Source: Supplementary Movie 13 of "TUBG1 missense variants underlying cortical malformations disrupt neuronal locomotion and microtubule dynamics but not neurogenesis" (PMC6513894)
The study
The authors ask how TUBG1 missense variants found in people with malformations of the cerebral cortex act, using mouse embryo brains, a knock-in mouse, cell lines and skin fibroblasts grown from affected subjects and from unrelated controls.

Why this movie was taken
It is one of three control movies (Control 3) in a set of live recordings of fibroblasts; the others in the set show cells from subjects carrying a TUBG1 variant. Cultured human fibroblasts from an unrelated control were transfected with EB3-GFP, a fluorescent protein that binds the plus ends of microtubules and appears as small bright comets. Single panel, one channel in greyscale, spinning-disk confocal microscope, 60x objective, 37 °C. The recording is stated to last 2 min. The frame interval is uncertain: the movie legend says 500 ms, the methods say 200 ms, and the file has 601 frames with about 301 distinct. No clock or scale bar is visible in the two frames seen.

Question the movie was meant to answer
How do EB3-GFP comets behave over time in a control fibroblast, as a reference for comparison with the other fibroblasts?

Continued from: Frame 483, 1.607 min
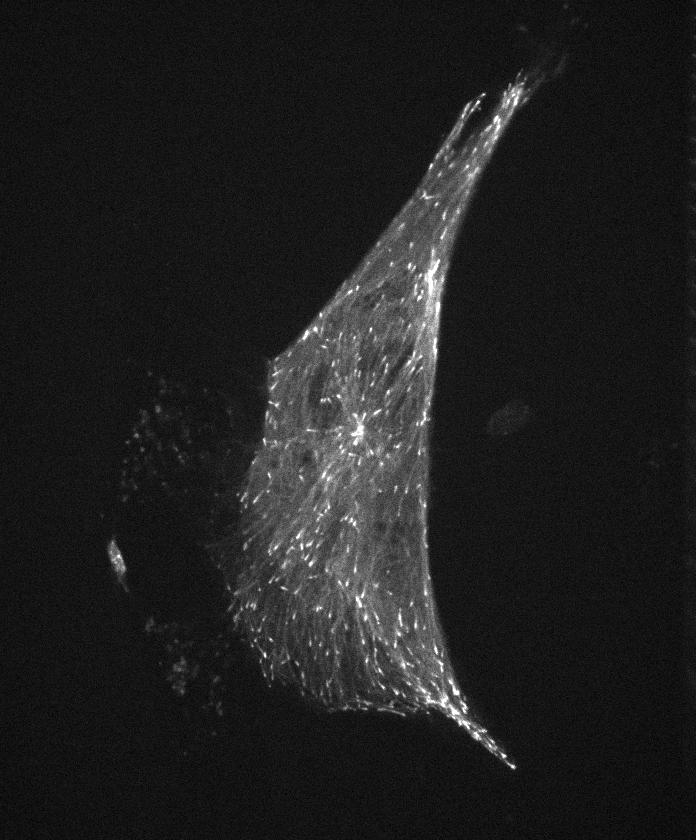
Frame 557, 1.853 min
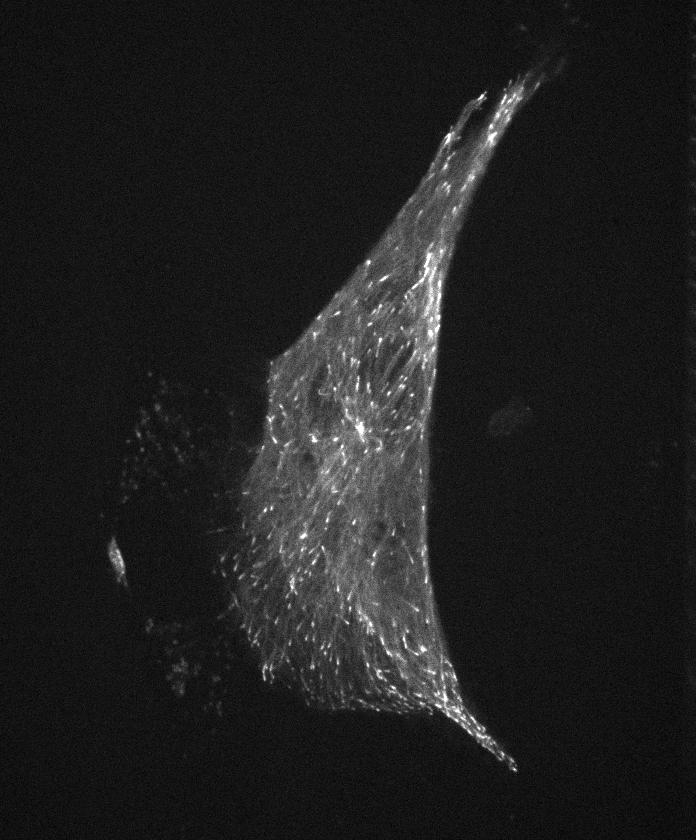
The centrosome keeps sending plus ends toward the notched margin, but none is seen to complete the trip. Comets leave the focus in a short crosswise row midway through the interval and get at most about halfway, while the comets lying near the edge, a few of them curving along it, are ends that were already there. The repeated row fits a lateral track out of the centrosome, and the curved ends suggest that some microtubules bend along the cortex instead of stopping at once. Small hooked paths close to the focus probably reflect local obstacles.

The dense stream that lay just below the centrosome moves toward the broad end, leaving fewer comets behind it while the fan toward the long extension stays well filled. Uneven timing of starts explains this better than a general loss of nucleation.

At the side margin, several separate comets again enter the dim rim, as they have since the start. A few comets again cross the presumed nucleus. Plus ends have gradually slowed, and typical growth speed is now about 15% below that of the first seconds, although comet number is unchanged. Starts and stops can therefore still balance while each end adds tubulin more slowly; light exposure or cooling could cause this, and nothing here separates them.

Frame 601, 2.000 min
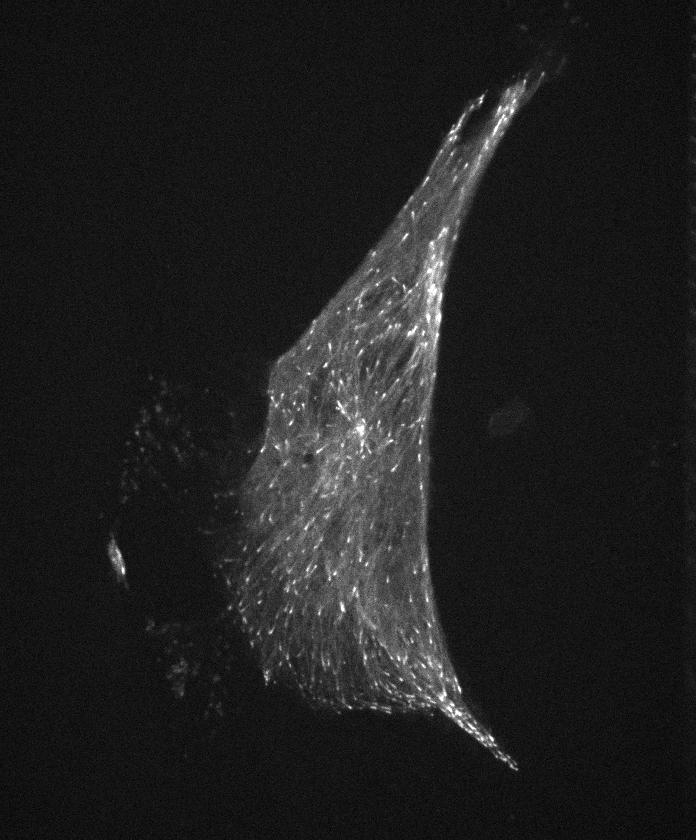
The centrosome ends the recording as it began, still releasing growing plus ends. Comets first draw out a short row from the focus, slanting between the notched margin and the long extension. About midway this row separates from the focus, and by the end short comets ring it again, including on the broad-end side that had thinned. This refilling supports the reading that the thinning reflected uneven timing of starts, not loss of nucleation, although rescued microtubules may contribute.

At the notched margin, ends gather, one following a hooked path, then leave scattered dim spots, so growth there again turns or stops. Comets arc along the dim oval's upper edge, consistent with an obstacle, and a few persist in the thin side rim.

Over two minutes this control fibroblast sustains a nearly fixed centrosomal source, mostly outward growth (about four in five tracked comets) and a steady number of growing ends, while their typical speed drops by about 15% and the corner beside the notched margin draws inward. Any variant effect would have to be judged by measuring comet speed, lifetime and direction across many cells, compared at the same time into the recording.

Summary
This interphase fibroblast keeps a polarised microtubule array while constantly renewing its growing plus ends, which EB3-GFP marks. From 0.000 to 2.000 min, a bright focus, almost certainly the centrosome, nearly holds its place as comets around it are exchanged. γ-Tubulin complexes there probably nucleate many of them, although rescued older microtubules can look the same. Output is visibly uneven: a fan toward the long extension near 0.61 min, a group toward the broad end near 0.73, an even fan by 1.18, and lateral rows from about 1.6.

About four in five tracked comets grow outward, along the cell's axis in the tapered extensions. A few grow inward, more often close to the centrosome, so not all ends there start from it. Some ends dim at the edge (about 0.29, 0.61 and 0.85 min), so the cortex probably stops growth; on the side margin ends enter a thin, dim rim throughout. Others bend or pass over the presumed nucleus, whose outline is unclear. The number of growing ends stays steady within a few percent, so starts and stops balance, while typical speed falls by about 15%. Signal fades steadily by about a fifth, probably from bleaching.

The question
The movie answers partly. It clearly shows the pattern of control behaviour: comets radiate from a stable centrosome, align with cell shape and turn over within seconds, with similar organisation at 0.000, 0.733, 1.353 and 2.000 min. The fans near 0.61 and 1.18 min show centrosomal output best, and the intervals ending at 0.287 and 0.613 min show comets lost at the margin. Relative speeds can be compared within the movie, but absolute speed cannot: there is no scale bar and the frame interval is disputed. Nucleation rate remains unmeasured, and EB3-GFP overexpression may itself alter dynamics. The other two control recordings also slow, by about a fifth, so a fair comparison with variant cells must use the same time window. One cell cannot define the normal range or show what a variant changes.

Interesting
First, growth slows while comet number holds, in this and both other controls. Light damage, cooling on the stage or slow depletion of a growth factor could explain it. I am fairly sure of the slowing, unsure of the cause. Recording with less light, and returning to an unexposed neighbouring cell at the end, would separate light from temperature.

Second, the centrosome's output looks uneven in direction (0.61–1.18 min). Among about 80 tracked starts, the mix of directions over time was no more uneven than chance, so random starts are enough; a weak preference could be missed. Tracking starts in many cells with γ-tubulin labelled would test this further.

Third, several ends take lateral routes to or toward the notched margin. The first arrivals (about 0.43 min) and the later row (about 1.6) share a line, but the fast end at 0.73 min arrives several comet lengths away. Older microtubules or actin may guide some of them; confidence is low to moderate. Co-imaging tubulin and actin, then cutting the presumed bundle with a laser, would test guidance.

Fourth, the corner beside the notched margin moves inward steadily from the start, by about 8–9% of the cell's width there, and loses its small projection. The centrosome and opposite margin shift the same way by only a few pixels, about a quarter as far, so drift alone does not explain it. Adhesion loss with local contraction could. I am fairly sure of the retraction. Imaging paxillin with EB3 would show whether adhesions disassemble, and whether plus-end arrival precedes it.

